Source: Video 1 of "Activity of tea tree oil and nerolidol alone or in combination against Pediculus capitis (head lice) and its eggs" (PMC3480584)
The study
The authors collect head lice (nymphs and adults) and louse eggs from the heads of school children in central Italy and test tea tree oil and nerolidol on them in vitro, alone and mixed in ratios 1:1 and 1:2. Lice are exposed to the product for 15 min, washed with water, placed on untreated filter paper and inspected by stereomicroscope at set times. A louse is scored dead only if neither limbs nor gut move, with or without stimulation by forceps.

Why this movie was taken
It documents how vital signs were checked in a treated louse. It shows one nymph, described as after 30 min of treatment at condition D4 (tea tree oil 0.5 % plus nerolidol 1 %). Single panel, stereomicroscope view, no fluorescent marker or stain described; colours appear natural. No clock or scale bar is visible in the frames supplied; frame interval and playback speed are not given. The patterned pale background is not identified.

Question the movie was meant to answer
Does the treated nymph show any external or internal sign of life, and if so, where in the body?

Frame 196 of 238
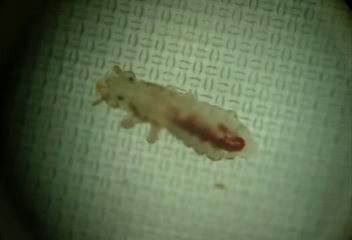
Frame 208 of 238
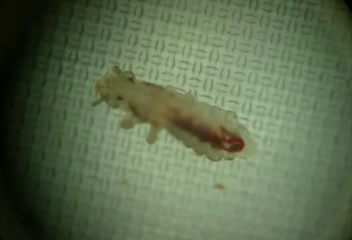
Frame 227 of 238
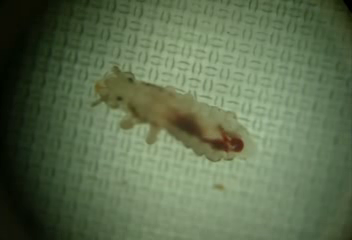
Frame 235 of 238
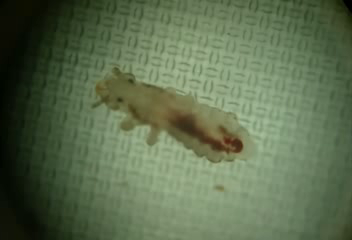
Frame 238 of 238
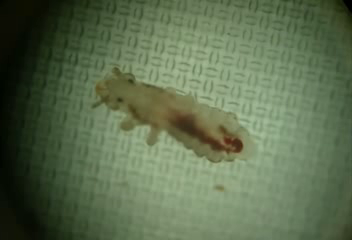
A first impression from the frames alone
A deep midgut constriction travels toward the head, then releases. Seen: after a notch opens at the loop base (about 204-208), the rear midgut narrows. The narrowest point shifts forward and by 224-227 leaves only a thread of meal. The stretch just vacated widens again, and the front meal becomes a shorter, broader, darker pocket. By 231-235 the waist thickens and the column rejoins. Antennae, legs and abdominal margin hold still. Inference: a ring of circular muscle contracts headward, pushing blood forward, then relaxes. Background describes only gut movement as a vital sign and gives no direction. A headward wave could be normal mixing, or disordered pacing in a poisoned gut. Only one such wave occurs, and there is no untreated control.

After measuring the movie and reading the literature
Treated louse's gut squeezes toward the head
In one limp, insecticide-treated louse nymph, a single deep squeeze travels along the blood-filled midgut toward the head and then releases, while the front of the gut becomes darker and fuller.

No untreated louse was filmed and there is no clock, so whether the treatment matters cannot be tested here. What can be tested is whether, in this one nymph, the late deep constriction really travels toward the head.

It does (one nymph, one complete event). With the body registered and the gut straightened into a kymograph, the blood column collapses in order from the loop base forward: s=70-74 px in frame 203, s=66 at 209, s=60 at 214, s=42 at 221. The narrowest point goes on to s=47 by frame 226. The gut then reopens in the same order, frames 222 to 233. The order was headward in 12 of 12 analysis choices, though one was weak. Limbs and outline move less than 1 px and sharpness is steady, so rolling, defocus and drift are unlikely.

Some measurements limit this. The stretch s=46-54 collapses almost at once. The middle loses 42 units of signal and the front gains 24, while the band total falls about 14 %, so forward transfer is likely but not balanced. One control strip also changes beside the loop.

The whole-movie kymograph adds two weaker thinnings of the front pocket running tailward, at frames 48-54 and 195-201. The second ends two or three frames before the headward wave; the first was followed by none. The signal lost from the front does not appear behind. A two-way shuttle is therefore only a suggestion. A second notch opens at the loop base as the movie ends.

The simplest account is a travelling contraction of the gut wall within ordinary intermittent motility. That circular muscle does it, and that it mixes the meal, are inferences. Disordered pacing caused by the oils remains open. In Video 2 the nymph's gut is too small and mobile to test.

The paper reports only 'persistent internal movements' of the gut as a life sign, with no direction. Figs 1, 3 and 4 were opened and show no gut movement. Fig. 3d gives 100 % mortality for D4 at 30 min, although this nymph, captioned 30 min at D4, has a moving gut; different time bases may explain that.

The nearest known result is Burgess, who saw occasional gut peristalsis in otherwise motionless treated head lice. What is left as new is direction and order in one animal. Rhodnius shows front-to-back waves and local contractions. Older louse monographs were out of reach. This is a modest new case of known gut motility. Filming untreated, solvent-only and treated nymphs with a clock, and counting waves in both directions, would decide what it means.

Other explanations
1. Disordered pacing in a poisoned gut. For: the nymph is treated and limp, dead nymphs show gut rupture (Fig. 4), and long quiet periods separate events. Against: collapse and release are orderly, and occasional gut peristalsis is known in other treated lice. The needed test, untreated and solvent-only nymphs filmed with a clock, cannot be run; about 35 %.
2. Tube rolling, sinking or leaving focus. For: the front pocket is blurred throughout and the band total falls about 14 %. Against: ordered minimum in three colour channels, ordered reopening, front signal rises, sharpness constant, outline still; about 8 %.
3. Whole-column simultaneous narrowing. For: s=46-54 is nearly simultaneous. Against: an 18-frame lag from s=74 to s=42, and a minimum that moves; about 3 %.
4. Camera drift, compression or duplicate frames. For: one control strip changes by 16 levels beside the loop. Against: shifts under 1 px during the wave, and the order persists without registration in 6 of 6 choices; about 1 %.
5. Passive displacement by body-wall movement. Against: outline moves less than 1 px; about 3 %.

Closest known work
Nearest: PMC2652450 (opened at gut passages). Head lice immobilised in silicone stay motionless 'with the exception of occasional peristaltic movements of the gut'. Same: motionless treated louse with intermittent gut peristalsis. Left as new: only the measured headward direction, the ordered release, and tailward thinnings of the front pocket, in one nymph.
PMC2800103 (opened at passages): 'merely internal gut movements' is a minor vital sign in lice; no direction.
PMC4405368 (opened at passages): Rhodnius anterior midgut shows front-to-back waves and local contractions seen through the cuticle; other species, other main direction.
PMC7947236 (opened at passages): Rhodnius midgut contractions about 11.6 peaks per 2 min in controls; no direction found.
PMC11091117 (opened at passages): tick kinin triggers midgut peristalsis; midgut muscles mix blood; direction not found.
PMC2933646 (opened at passages): Drosophila larval midgut junction; front-to-back is the stated usual direction (abstract).
PMC3969292 (opened at passages): reverse flow discussed for the honeybee crop only.
PMC11108126 (searched): body louse, no match on gut contraction.
No open measurement of headward midgut waves in Pediculus was found in 10 searches; older louse monographs could not be reached.

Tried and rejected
Rejected after measuring: rolling or defocus, simultaneous narrowing of the whole column, drift, duplicate frames. Thresholded width reads zero at the waist, so integrated absorbance was used. My earlier claim that meal is moved both ways was withdrawn: signal lost from the front in the two tailward events does not appear behind, and the band total also drifts slowly (149 at frame 60 to 174 at 190), so absorbance is not a strict volume measure. The first reader's 'only one such wave' holds only for complete headward waves. The Video 2 kymograph showed no clear wave but is too coarse to count as absence.

